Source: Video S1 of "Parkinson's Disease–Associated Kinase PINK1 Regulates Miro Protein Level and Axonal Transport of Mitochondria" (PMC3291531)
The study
The authors change the levels of PINK1 and of Miro, a mitochondrial outer membrane GTPase that helps link mitochondria to kinesin motors, in Drosophila and in cultured cells. In living, anaesthetised third-instar larvae they film mitochondria in motor neuron axons and test what these changes do to them.

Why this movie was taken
It is the wild-type reference for the movies of altered genotypes. Mitochondria-targeted GFP (mitoGFP, green) is expressed in motor neurons with OK6-Gal4 and marks mitochondria. The single panel shows a stretch of segmental nerve lying horizontally, close to the ventral ganglion, which is to the right; anterograde (away from the cell bodies) is to the left. Just before filming, a central stretch about 61.5 µm long was photobleached for 30 s so that mitochondria entering it would stand out. Laser-scanning microscope, 63x oil objective, one frame every 2 s for 300 s. The recorded field was about 98 µm long; scale bar 10 µm.

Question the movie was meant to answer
How do mitochondria behave in wild-type motor axons: do they move, in which directions, how far and how fast, and what do they look like?

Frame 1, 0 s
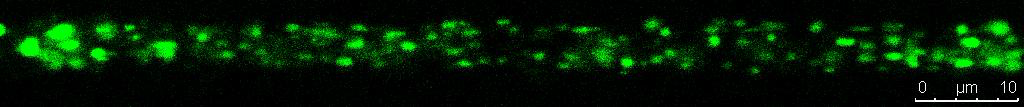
Motor neurons in the ventral ganglion send their axons out through this segmental nerve to distant body-wall muscles, and mitochondria must be carried along them to supply ATP and buffer calcium at far-off terminals. Drosophila axonal microtubules are known to point their plus ends away from the cell body, so kinesin-1, coupled through Milton and Miro, drives anterograde runs, and dynein drives the return. Many mitochondria stay docked. PINK1 probably acts on this machinery through Miro, so the wild-type balance of moving, pausing and stationary organelles is the baseline here.

At this moment the mitochondria are separate organelles, dots and short rods about a micrometre long, rather than a continuous network. They lie side by side across the nerve because several axons are bundled together, so neighbours need not share an axon. Matrix mitoGFP is strongest in the mitochondria toward both ends, outside the bleached stretch. The distal ones in the close-up span roughly 2 µm, but saturation and overlap could make clusters look like single organelles. The central mitochondria are dimmer yet still visible, so bleaching was incomplete: residents remain as landmarks, and brighter arrivals should stand out. One frame cannot yet tell which are moving.

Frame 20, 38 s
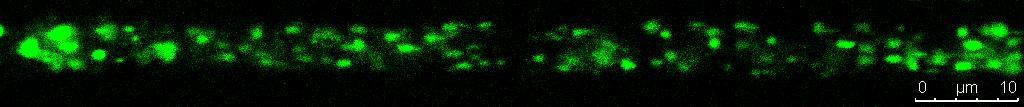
Most brighter mitochondria hold position, while a minority already travel both ways. The residents stay in place along the nerve over 38 s, so they are probably docked and the nerve itself has barely shifted.

The fastest run is retrograde. Toward the proximal end, a compact mitochondrion leaves a resident at about 10 s and crosses roughly 13 µm toward the ganglion by 28 s, about 0.7 µm/s, passing smaller residents on the way. Dynein is the likely motor. The resident it left is then about half as bright, which fits the end of an overlap, though fission is possible.

Anterograde transport is slower. In the distal half, one mitochondrion draws away from a docked one at about 8 s and covers about 7 µm by 36 s, near 0.25 µm/s, as expected for kinesin-1 acting through Milton and Miro. Near mid-nerve, a dim mitochondrion slips about 3 µm distally past a brighter one that itself creeps distally, springs back about 1 µm at 26 s and creeps on. Opposed motors or an elastic tether could cause that reversal.

A small mitochondrion emerging beside a bright distal one by 38 s may be starting another retrograde run.

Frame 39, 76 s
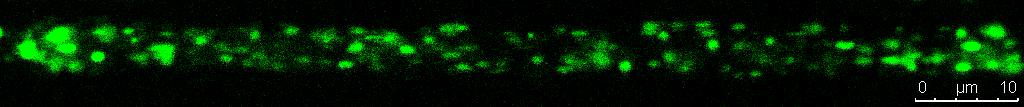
Anterograde runs now start at several places, while single mitochondria also run toward the ganglion past mostly docked neighbours. Near the proximal end of the bleached stretch, one mitochondrion moves about 4 µm away from the ganglion, fastest around 44–56 s (roughly 0.2 µm/s), then slows beside a resident. After 62 s, farther distally, another leaves a resident's position and covers 2–3 µm, and a small one along the nerve's edge probably makes a longer run in the same direction. These stop-start runs fit kinesin-1 pulling on cargo that is intermittently held.

Near mid-nerve, one organelle peels away from a mitochondrion that stays behind, then overlaps the next distal one by 70 s. Fission followed by fusion is possible, but overlapping organelles separating and passing would look the same. The mitochondrion that sprang back earlier still shuttles, about 1 µm toward the ganglion by 64 s and 2 µm away by 76 s.

Two cargoes run retrograde, probably on dynein. A diffuse one near mid-nerve covers over 4 µm between 40 and 54 s, about 0.3 µm/s, until lost against a bright resident. The small distal one suspected earlier pauses, then moves about 3 µm and is lost beside a bright mitochondrion by about 60 s.

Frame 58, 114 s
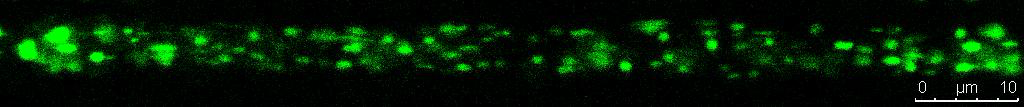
Anterograde runs lengthen, and a fast retrograde run appears by the end of the interval. Near the proximal end, a mitochondrion leaves the cluster, passes a docked neighbour between 80 and 88 s without shifting it, and is about 8 µm farther out by 114 s, averaging 0.2 µm/s. It seems to be an arrival entering the bleached stretch; its blurring on the way suggests its axon leaves the focal plane. In the distal half, a dim mitochondrion along one edge covers roughly 10 µm at about 0.3 µm/s. These runs show kinesin-type transport continuing past docked organelles.

A small mid-nerve mitochondrion creeps, then appears to jump 1.5 µm between 102 and 108 s, as expected if kinesin-1 engages intermittently or a tether releases.

Just proximal to mid-nerve, a small mitochondrion emerges beside a bright resident at about 104 s and runs 5 µm toward the ganglion by 112 s, about 0.6 µm/s, until it meets the outline of another resident. Dynein is the likely motor. Retrograde runs are fewer than anterograde ones but quicker. A small protrusion toward the ganglion beside a bright distal mitochondrion has not become a run. Many organelles remain docked.

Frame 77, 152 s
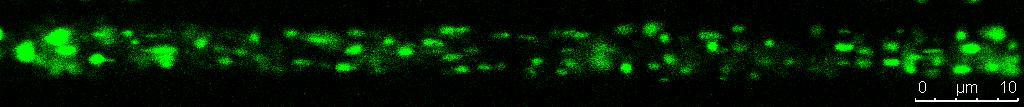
A retrograde mitochondrion now makes the longest run of the interval, against a background of slower anterograde traffic. In the proximal half, a diffuse organelle clears a docked neighbour by 120 s and travels toward the ganglion at about 0.7 µm/s until 132 s; probably the same one reappears at 140 s and continues past two more residents, for roughly 14 µm in all by 152 s. It may continue the run that met a resident at 112 s, though it cannot be followed through the overlap. A second faint organelle moves about 2 µm the same way between 128 and 134 s. Dynein is the likely motor for both.

Along one edge of the distal half, an anterograde mitochondrion covers about 7 µm between 114 and 146 s, roughly 0.2 µm/s, and reaches a docked resident's outline. Several small organelles follow the same direction, each covering 2–4 µm. Such spaced runs fit kinesin-1 hauling individual cargoes, though neighbours may not share an axon.

At the proximal end, a thin rod emerges from a bright docked mitochondrion by 144 s and moves anterograde. A similar extension lay on the ganglion side at about 130 s, so it probably passed by rather than being a fission product.

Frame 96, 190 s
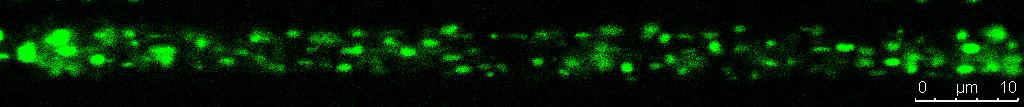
Anterograde transport is the more frequent direction, and one run shows a mitochondrion passing a docked neighbour. A small rod that left the proximal cluster reaches a bright resident by about 170 s, stalls along its flank until 176 s, and emerges on its far side by 190 s, while the resident stays put. If this is one organelle throughout, it covers roughly 10 µm, at up to about 0.4–0.5 µm/s before slowing near the resident. That supports the earlier reading that such emerging rods are passers-by rather than fission products.

Along the distal edge, another leaves a resident and covers about 3.5 µm by 184 s. Near mid-nerve, a tiny mitochondrion creeps about 2.5 µm, closer to 0.1 µm/s. Kinesin-1 runs are often interrupted, so such spread is expected.

Retrograde runs continue. Just proximal to mid-nerve, a tiny mitochondrion emerges from a diffuse resident at 178 s, waits at about 180–184 s, then sprints past two residents by 188 s, nearly 6 µm in 10 s. In the distal part, another detaches from a bright resident at about 172 s and creeps 1–2 µm toward the ganglion. A bright rod appears at the distal boundary by 190 s, but its direction is unresolved.

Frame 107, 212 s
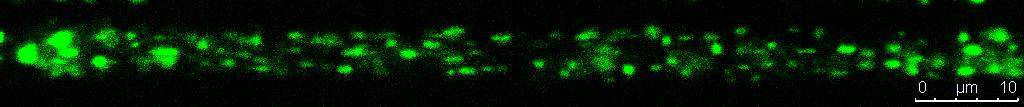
Small mitochondria keep running away from the ganglion, but these runs are short and often end beside docked organelles. Near the distal end, a rod travels about 2 µm anterograde, roughly 0.1 µm/s, then slips against the flank of a bright resident that stays put. The resident's short protrusion toward the ganglion persists and still has not become a run. Along one edge, another mitochondrion leaves a neighbour around 194–198 s and covers about 3.5 µm, roughly 0.2 µm/s, joining a resident's outline by 212 s. On the opposite edge, the tiny mid-nerve creeper passes beneath a docked mitochondrion without shifting it. Such differing speeds probably reflect varying motor engagement or tethering on individual cargoes; these overlaps do not show fusion.

Retrograde cargoes are quicker, probably driven by dynein. A diffuse mitochondrion sweeps about 5 µm toward the ganglion from the bright distal cluster between 190 and 198 s, near 0.5 µm/s. The small one that detached from a distal resident creeps on until about 200 s and then seems to speed up, though it is hard to follow among neighbours. The bright rod at the distal boundary also looks retrograde: it reaches the bright cluster by about 200 s.

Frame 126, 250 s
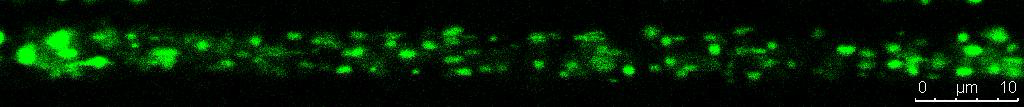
Transport in both directions goes in stops and starts, and one retrograde mitochondrion shows this most clearly. In the distal half, a small organelle runs about 9 µm toward the ganglion between 214 and 228 s, roughly 0.65 µm/s, passing a bright docked mitochondrion that does not move. It then halts just beyond it and is still there at 250 s. Dynein probably disengaged, or an anchor caught the cargo.

Near mid-nerve, an anterograde mitochondrion draws out of a resident's outline around 224 s and creeps until about 244 s. It then jumps about 1.5 µm in 6 s, ending 4–5 µm distal to the resident, which stays behind dimmer. Two overlapping organelles parting would explain this, though fission is possible.

The tiny mitochondrion that passed beneath a docked neighbour advances in steps: about 1.5 µm by 224 s, a pause, another 1.5 µm between 232 and 238 s, then another stop. Pauses without an obvious neighbour suggest that motors switch off or tethers catch the cargo, rather than contact with another mitochondrion.

In the proximal part, a rod covers about 3 µm anterograde at 0.1–0.2 µm/s and overlaps a resident by 238 s. At the distal boundary, bright rods enter toward the ganglion from 226 s.

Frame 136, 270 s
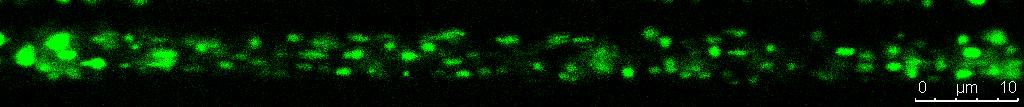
Mitochondria now run in opposite directions close together. In the distal part of the bleached stretch, a rod leaves a diffuse resident and moves about 3 µm retrograde by 264 s, roughly 0.2 µm/s, then slows. It keeps its rod form and leaves a faint signal behind, probably a separate resident. Dynein is the likely motor.

Farther distally, a thin mitochondrion emerges on the ganglion side of a bright resident at 254 s, separates by 256 s and reaches the next bright cluster by about 264–266 s, a run of 3–4 µm. A small anterograde mitochondrion comes from that cluster; the two overlap at 258–264 s and part again, the anterograde one reaching about 2 µm beyond by 270 s. Passing is the simplest reading, in one axon on separate tracks or in neighbouring axons, although brief contact with exchange cannot be excluded. The thin one may itself have passed the bright resident from behind; release or fission there also remains possible.

Anterograde transport continues along one edge near mid-nerve: a mitochondrion covers about 1 µm by 254 s, nearly stalls until 264 s, then moves another 1.5 µm. The small retrograde cargo that halted in the distal half has not restarted.

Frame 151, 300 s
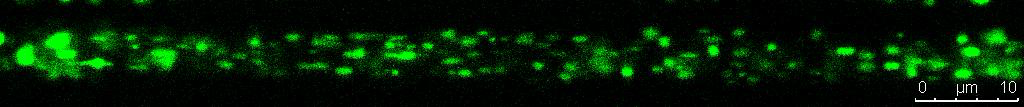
Retrograde transport is now conspicuous: the same rod that slowed after leaving the diffuse resident resumes its run toward the ganglion. It reaches a bright docked mitochondrion by 280 s, slips along it until about 290 s, emerges on the ganglion side by 296 s and touches the next resident by 300 s. It covers about 8 µm, with bursts of 0.5 µm/s or more, fitting intermittent dynein activity. Both residents stay put, so passing is likelier than fusion followed by fission.

Two more cargoes go the same way. Farther distally, a thin rod leaves a bright cluster at about 274 s and covers about 12 µm by 300 s, near 0.5 µm/s. The small mitochondrion halted since 228 s leaves at 282–284 s and moves about 7 µm in 8 s, so a stop of nearly a minute was reversible.

Anterograde cargoes continue too. Proximally, a rod passes a bright resident and appears about 4–5 µm farther on by 296 s. Two others move 2–3 µm along one edge, one pausing between 276 and 284 s.

Over the whole recording, wild-type axons keep many mitochondria docked as separate dots and rods, while others travel both ways: anterograde runs more often and slower, retrograde runs fewer and faster.

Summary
Motor neurons supply distant terminals with mitochondria along microtubules: kinesin-1, linked through Milton and Miro, is known to drive outward runs, and dynein the return. Throughout the 300 s, somewhat more than half of the resolved mitochondria kept their places over any minute, as separate dots and short rods. Traffic in both directions was present from the first seconds. Anterograde runs were the more frequent: cargoes moved at 0.1–0.3 µm/s with pauses, and several could be followed, with likely identity through overlaps, for 20–40 µm. One rod from the proximal cluster passed a docked resident by 190 s, covering roughly 10 µm at up to 0.4–0.5 µm/s.

Retrograde runs were fewer, often dim, and faster: about 13 µm at 0.7 µm/s from 10 to 28 s, others at 104–158 s and 178–188 s, 9 µm at 0.65 µm/s from 214 to 228 s, and several at 250–300 s. This fits a partly tethered population whose mobile members are driven by intermittently engaged motors. The motors and tethers themselves are not visible.

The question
The movie answers this for one nerve. Wild-type mitochondria are discrete dots and rods, typically about 1–2 µm long in the bleached stretch, close to what the optics can resolve. Many are docked (compare 0, 76 and 300 s), and the rest move both ways throughout. Anterograde runs average 0.1–0.3 µm/s; retrograde bursts reach 0.5–0.7 µm/s or slightly more, between pauses that lower the average. Single uninterrupted stretches mostly cover 2–13 µm, and whole journeys up to about 40 µm. Distances are minimum values, because cargoes merge with residents or leave focus. Incomplete bleaching, overlapping axons and saturation prevent reliable flux counts, exact lengths or single-axon assignment. One nerve cannot define the wild-type range or show PINK1's effect.

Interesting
Moving mitochondria repeatedly pass docked ones without shifting them (80–88, 170–190, 280–296 s), and two travelling in opposite directions pass each other at 258–264 s. If they share an axon, docking may leave neighbouring tracks free. The passing is fairly certain, but the shared axon is not. Labelling single neurons would test this.

Stops are reversible and need no visible neighbour. One retrograde mitochondrion ran 9 µm, halted for nearly a minute (228–282 s), then restarted in the same direction. Motors may switch off, or local anchors such as syntaphilin-like tethers or calcium acting on Miro may catch the cargo. The pause is certain, the cause speculative. Film calcium alongside, and test calcium-insensitive Miro.

Retrograde runs look faster but rarer than anterograde ones. Dynein may pull steadily once engaged while kinesin-1 cargoes are more often interrupted, or slow, dim retrograde cargoes may be missed. I am fairly confident of the speed difference here, less of the relative numbers. Loss of Miro is reported to reduce effective transport in both directions [PMC4211407], so it would be useful to score run speed and pause time separately for each direction in many larvae; photoactivating small groups of mitochondria would also separate passing from fission or fusion.

